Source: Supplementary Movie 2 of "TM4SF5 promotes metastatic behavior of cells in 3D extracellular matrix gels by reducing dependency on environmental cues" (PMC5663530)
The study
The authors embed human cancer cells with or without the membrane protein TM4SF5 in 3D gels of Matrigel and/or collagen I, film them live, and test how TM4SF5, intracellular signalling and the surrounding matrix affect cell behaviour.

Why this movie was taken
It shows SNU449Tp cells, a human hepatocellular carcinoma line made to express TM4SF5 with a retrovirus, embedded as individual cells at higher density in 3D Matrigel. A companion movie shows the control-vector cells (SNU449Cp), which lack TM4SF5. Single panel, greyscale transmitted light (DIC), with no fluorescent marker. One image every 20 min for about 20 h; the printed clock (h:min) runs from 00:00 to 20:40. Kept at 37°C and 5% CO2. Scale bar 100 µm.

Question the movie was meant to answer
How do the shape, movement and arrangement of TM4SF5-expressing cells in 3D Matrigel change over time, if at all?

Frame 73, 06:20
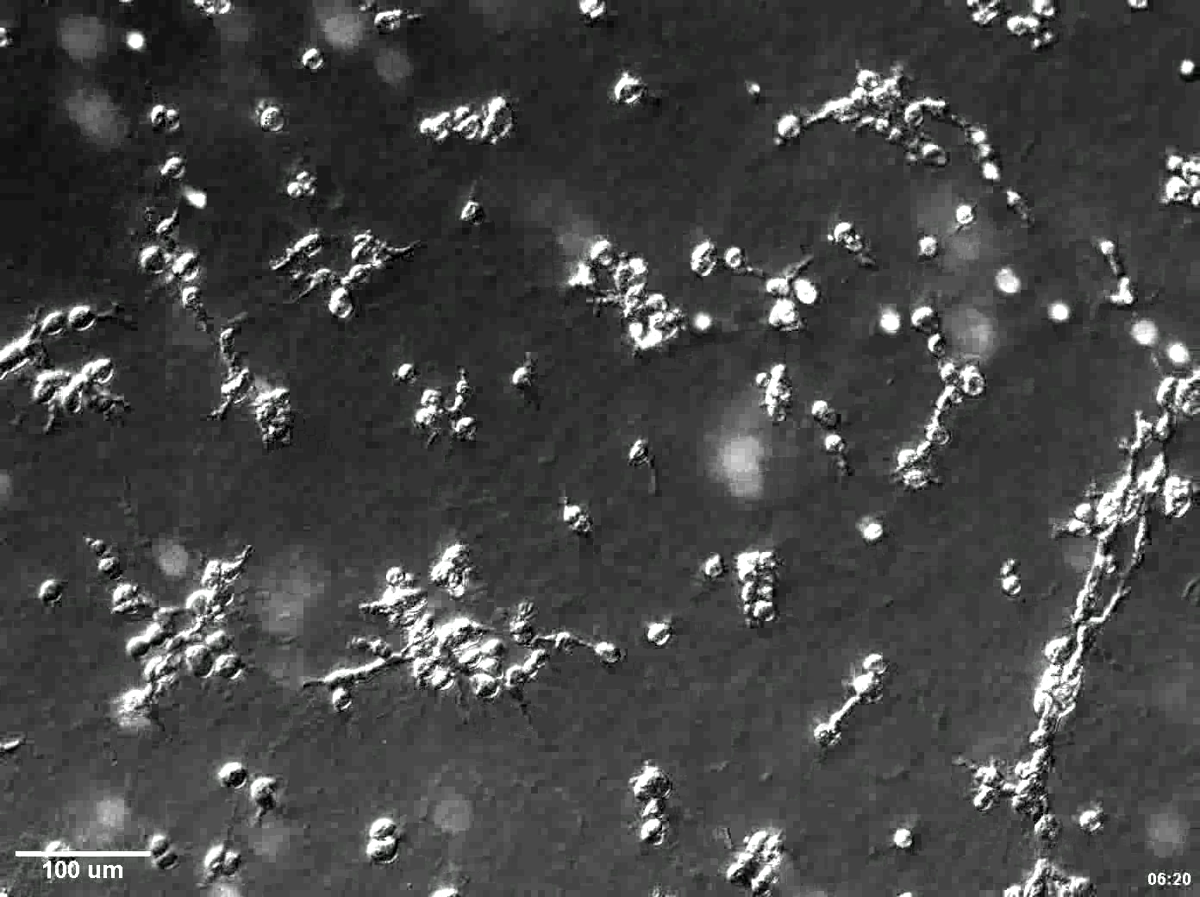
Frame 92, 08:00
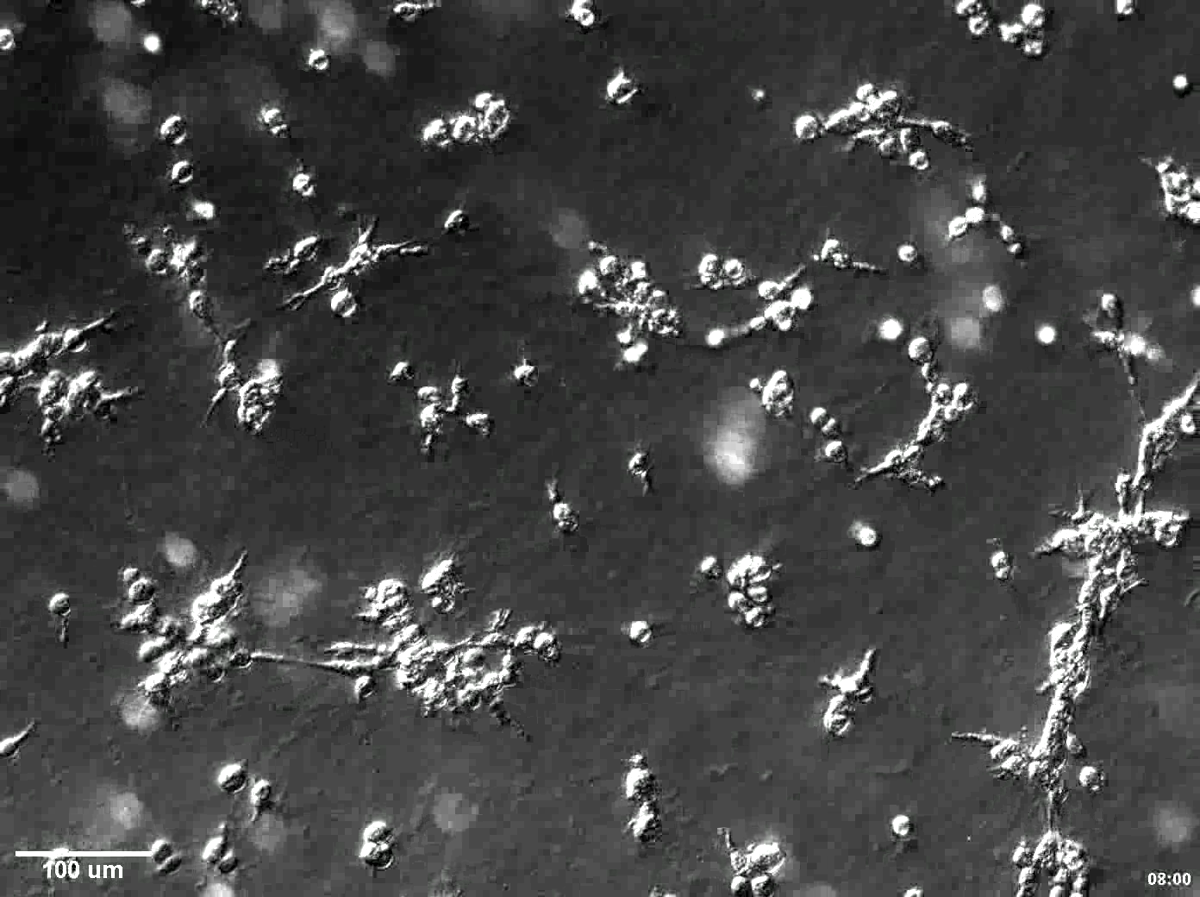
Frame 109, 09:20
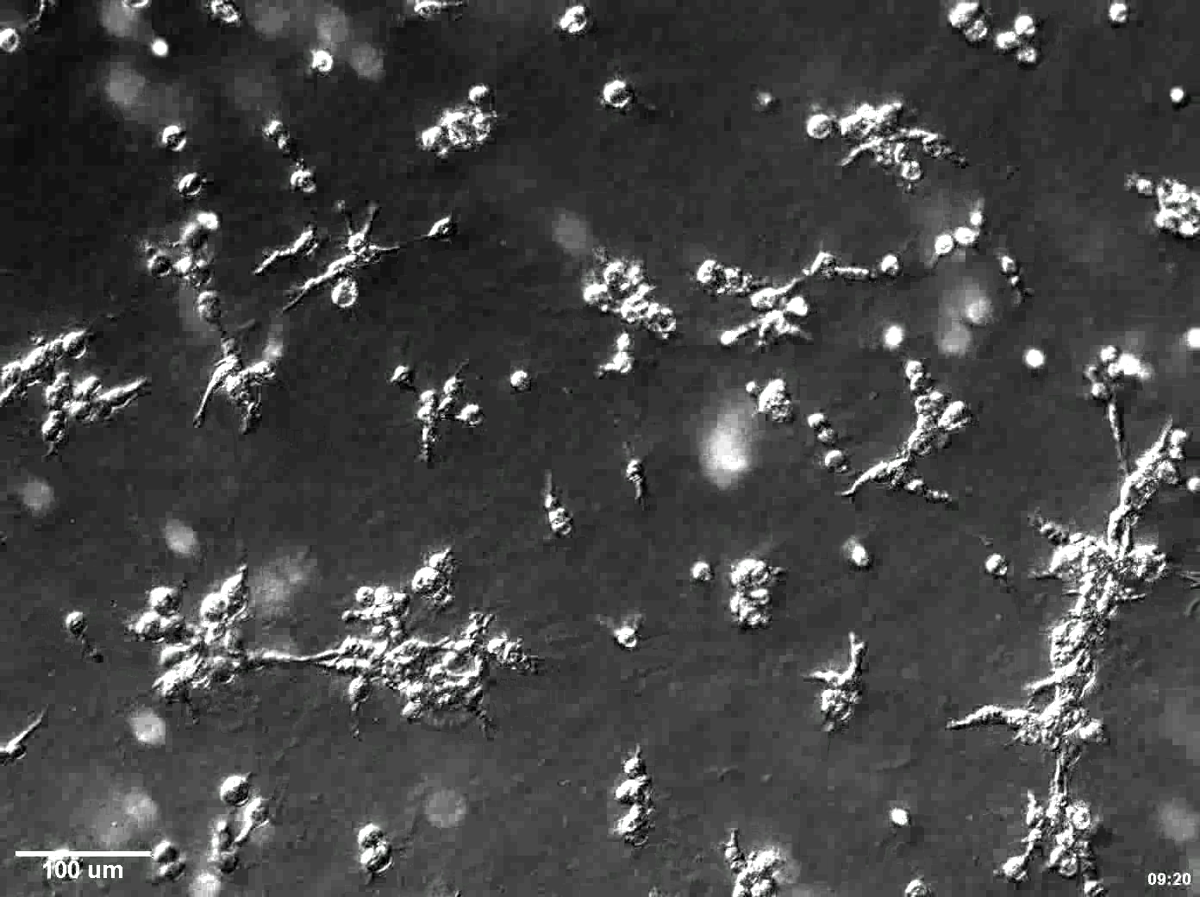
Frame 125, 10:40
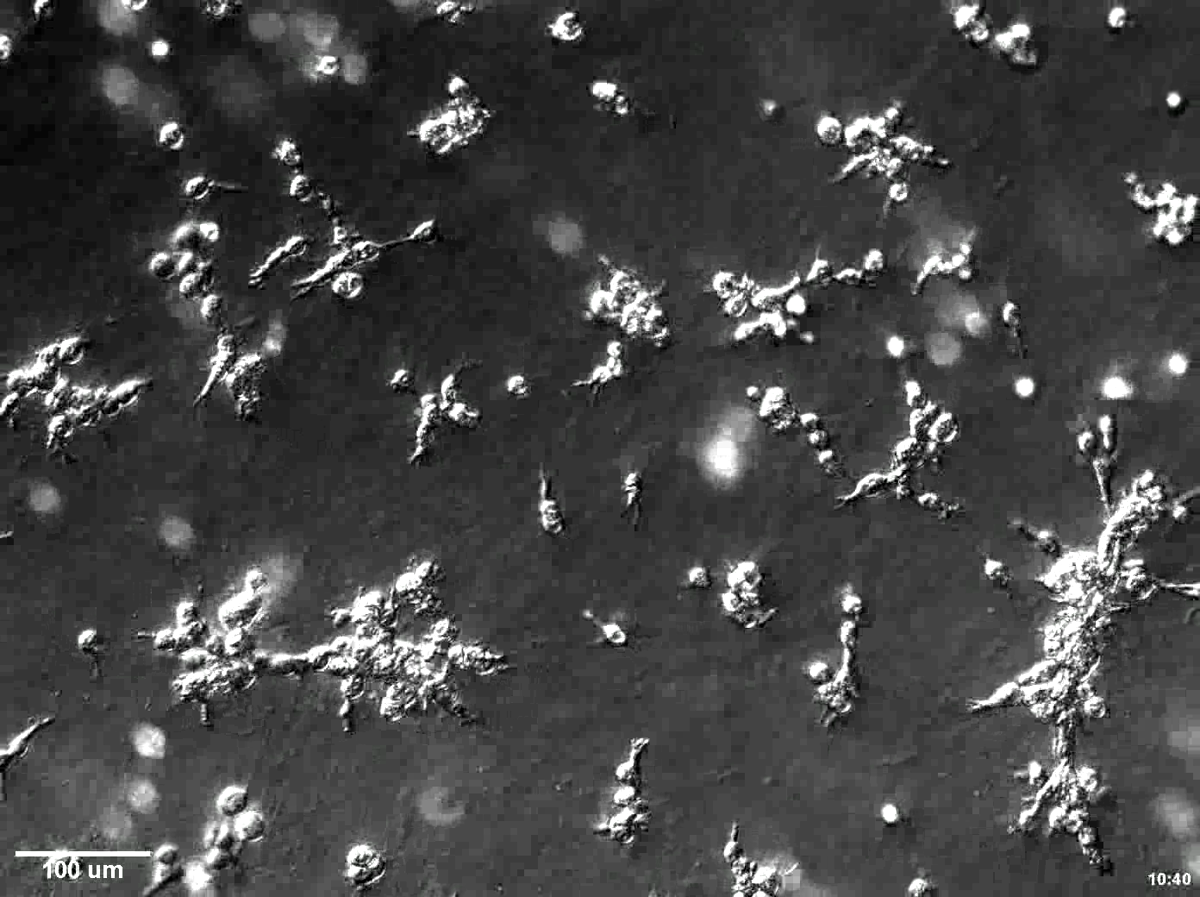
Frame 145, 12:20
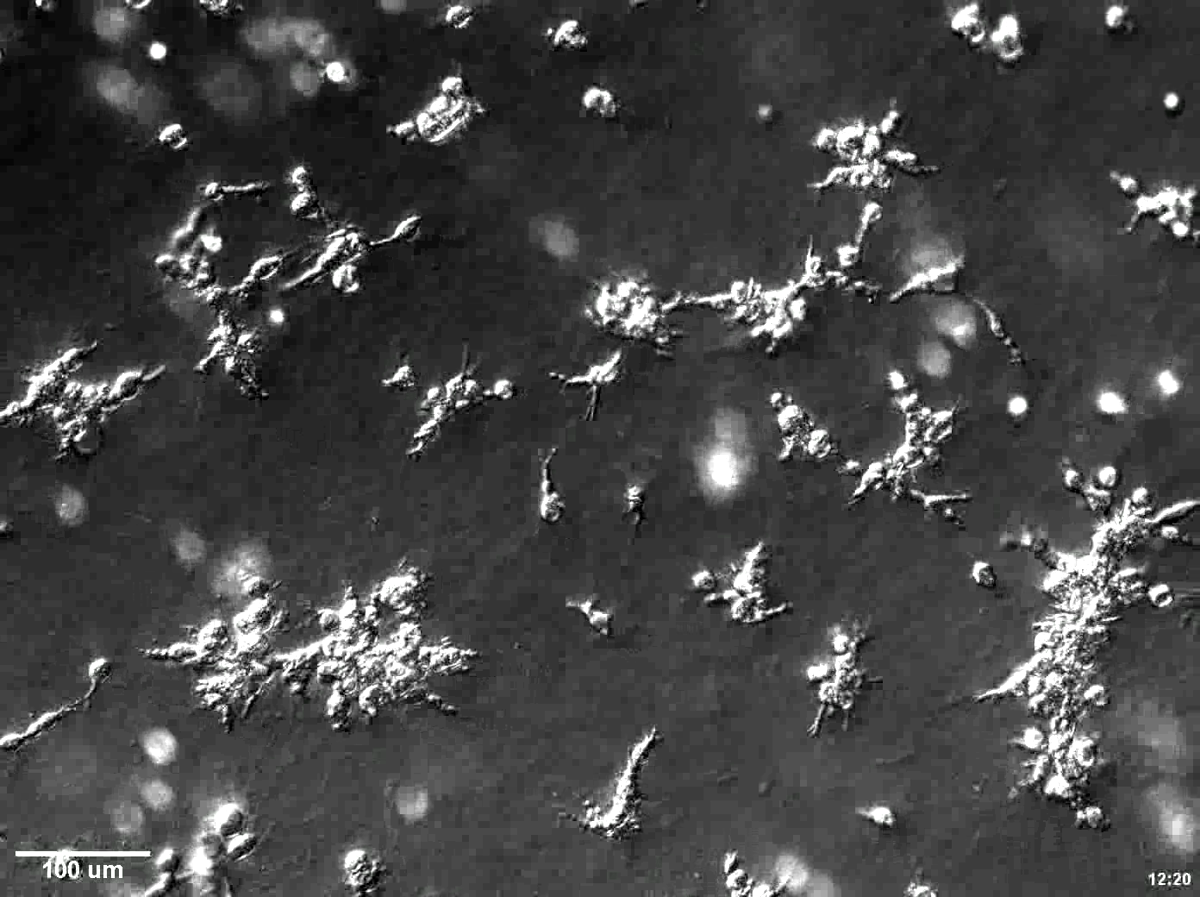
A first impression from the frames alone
A lone round cell approaches a cluster before any visible contact, then speeds up once the process arrives. From about 07:00 to 09:20 this cell stays round and moves roughly 20 µm toward a small cluster whose growing process still ends tens of micrometres away. Between 10:00 and 10:40 it moves about as far again in a much shorter time and ends at the process tip. The two phases suggest a weak pull at a distance, perhaps through strained matrix, followed by strong pulling on contact. Other nearby round cells also move in roughly this direction, so local gel flow is the main alternative, and a process too thin for DIC is another.

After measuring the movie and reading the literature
Lone cancer cell joins a cluster, accelerating beforehand
One liver-cancer cell in a soft gel turned toward a small cluster and sped up smoothly while still tens of micrometres away; nearby objects shared part of the early movement, and what caused the rest (crawling, or a pull too fine to see) was not tested.

The cell's approach is real; the two-step story is not, and the cause is untested. This is one cell in one movie. A test across other recruitment events was run but did not detect this cell, so it settles nothing.

Seen: the movie holds 63 distinct 20-min images. A lone cell drifting up and left turned at about 07:00 and moved about 20 µm toward a small cluster by 09:20, with 86 to 45 µm still separating it from the cluster's process. It moved another 17-21 µm between 10:00 and 10:40 and touched at about 11:00. Speed climbed gradually from about 3 to 26 µm/h between 07:20 and 10:20, the largest edge step coming before contact; afterwards edge steps did not grow. The cell lengthened and faint material lay behind it.

How much was shared? In the first phase the cell moved 19.8 µm down against a median of 4.7 for patches within 110 µm, with identical sideways drift. None of 13 matched it, but within 150 µm 4 of 21 did, so the first phase might be mostly shared motion. Its pace then, 6-9 µm/h for two hours, also lies within this cell's earlier 3-10 µm/h. In the fast run it moved 30.6 µm, and 0 of 24 patches moved half as far. That run is not local flow.

Is there a pull at a distance? Across round Tp cells, motion toward the nearest large cluster above local flow was small at 20-40 µm (0.90 µm/h, CI 0.08-1.81, n=60) and about zero beyond. Fast moves at gaps over 20 µm went toward in 4 and away in 3 of 149. This does not support a specific pull at 45-85 µm. A fine tether is possible: no line was found in 10 of 10 frames, but compression erases faint texture.

Inferred: carriage by deforming gel, then crawling or fine pulling. The source paper reports gathering of Tp cells and beads moving with them, with bead tracks converging on a focus in Fig 3B; Figs 1, 2, 6 and Supplementary Fig 4 add no recruitment measurement. The nearest opened work describes aggregation by Matrigel-transmitted pulling; process-led coalescence and traction-guided approach are also known. What is left as new is one time course. Beads in the gap and a membrane label would separate the explanations.

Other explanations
1. Flow or drift alone: 0.1 for the whole event. For: 4 of 21 patches within 150 µm match the first phase. Against: 0 of 13 within 110 µm match it, and 0 of 24 reach half of the second move.

2. A tether or filopodium below DIC and codec resolution: 0.2. For: smooth acceleration; the turn at 07:00-07:20 coincides with the process emerging. Against: no line in the gap in 10 of 10 frames tested (z at most 1.7), while the trail behind reads 3.4-8.7 in four frames. Codec blocks flatten faint texture, so this is weak.

3. A distant pull through strained gel, specific to this process (first reader's idea): 0.1. For: this cell exceeded local motion at gaps of 45-86 µm; round Tp cells at 20-40 µm show 0.90 µm/h above flow (CI 0.08-1.81, n=60). Against: 0.09 (CI -1.45 to 1.51, n=43) at 40-70 µm and 0.02 (n=25) at 70-110 µm; at gaps >20 µm fast moves go toward in 4 and away in 3 of 149; this cell moved away from a nearer structure about 17-20 µm off. The screen repeats cells and uses many bins.

4. Wandering that happened to meet the cluster: 0.05 for the whole event. Fits 6-9 µm/h in the first two hours, not 14-26 µm/h.

Chemotaxis is untestable here.

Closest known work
Nearest opened: PMC8678614 (passages): MDA-MB-231 cells under Matrigel aggregate centripetally by ECM-mediated 'collective pulling'. Same: gathering attributed to force through Matrigel. Differs: coculture, population measures. Left as new: only the time course of one lone SNU449Tp cell against a process tip.

PMC5663530 (source, opened): same cells; bead drag and gathering; this event not analysed.

PMC4366230 (passages): probe and facilitator cells in Matrigel extend, touch, contract and pull aggregates together; 'dervish' cells exceed 25 µm/h. Differs: aggregates after >100 h, pull follows contact.

PMC9424768 (passages): airway smooth muscle cells migrate directionally toward one another on Matrigel-collagen, depending on actomyosin. Differs: cell type, collagen.

PMC6327038 (passages): endothelial cells recruit bead-marked Matrigel during network assembly. Differs: no lone-cell event.

PMC10797481 (search listing only): endothelial mechanical communication through fibrous matrix.

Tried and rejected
- Global phase correlation as drift: dominated by moving cells; replaced by neighbour patches.
- Nearest-cluster screen: assigns this cell to the structure above until 10:00, so misses the first phase; it catches the run starting at 10:00 (+27.8 µm in that hour, 23.6 above flow).
- Automated join screen: 7 joins from 39 Tp tracks, but not this cell, and some gaps are wrong (3.4 to 44.1 µm in one track). Failed its positive control; inconclusive.
- Threshold-110 tip finder failed at 10:00; replaced by threshold 95.
- Centroids after 10:20 (mask 59-95 px): lower edge used instead.
- Speck tracks: codec-quantised, direction only.
- Gap tether profile: negative ahead of the cell, positive behind; weak under compression.

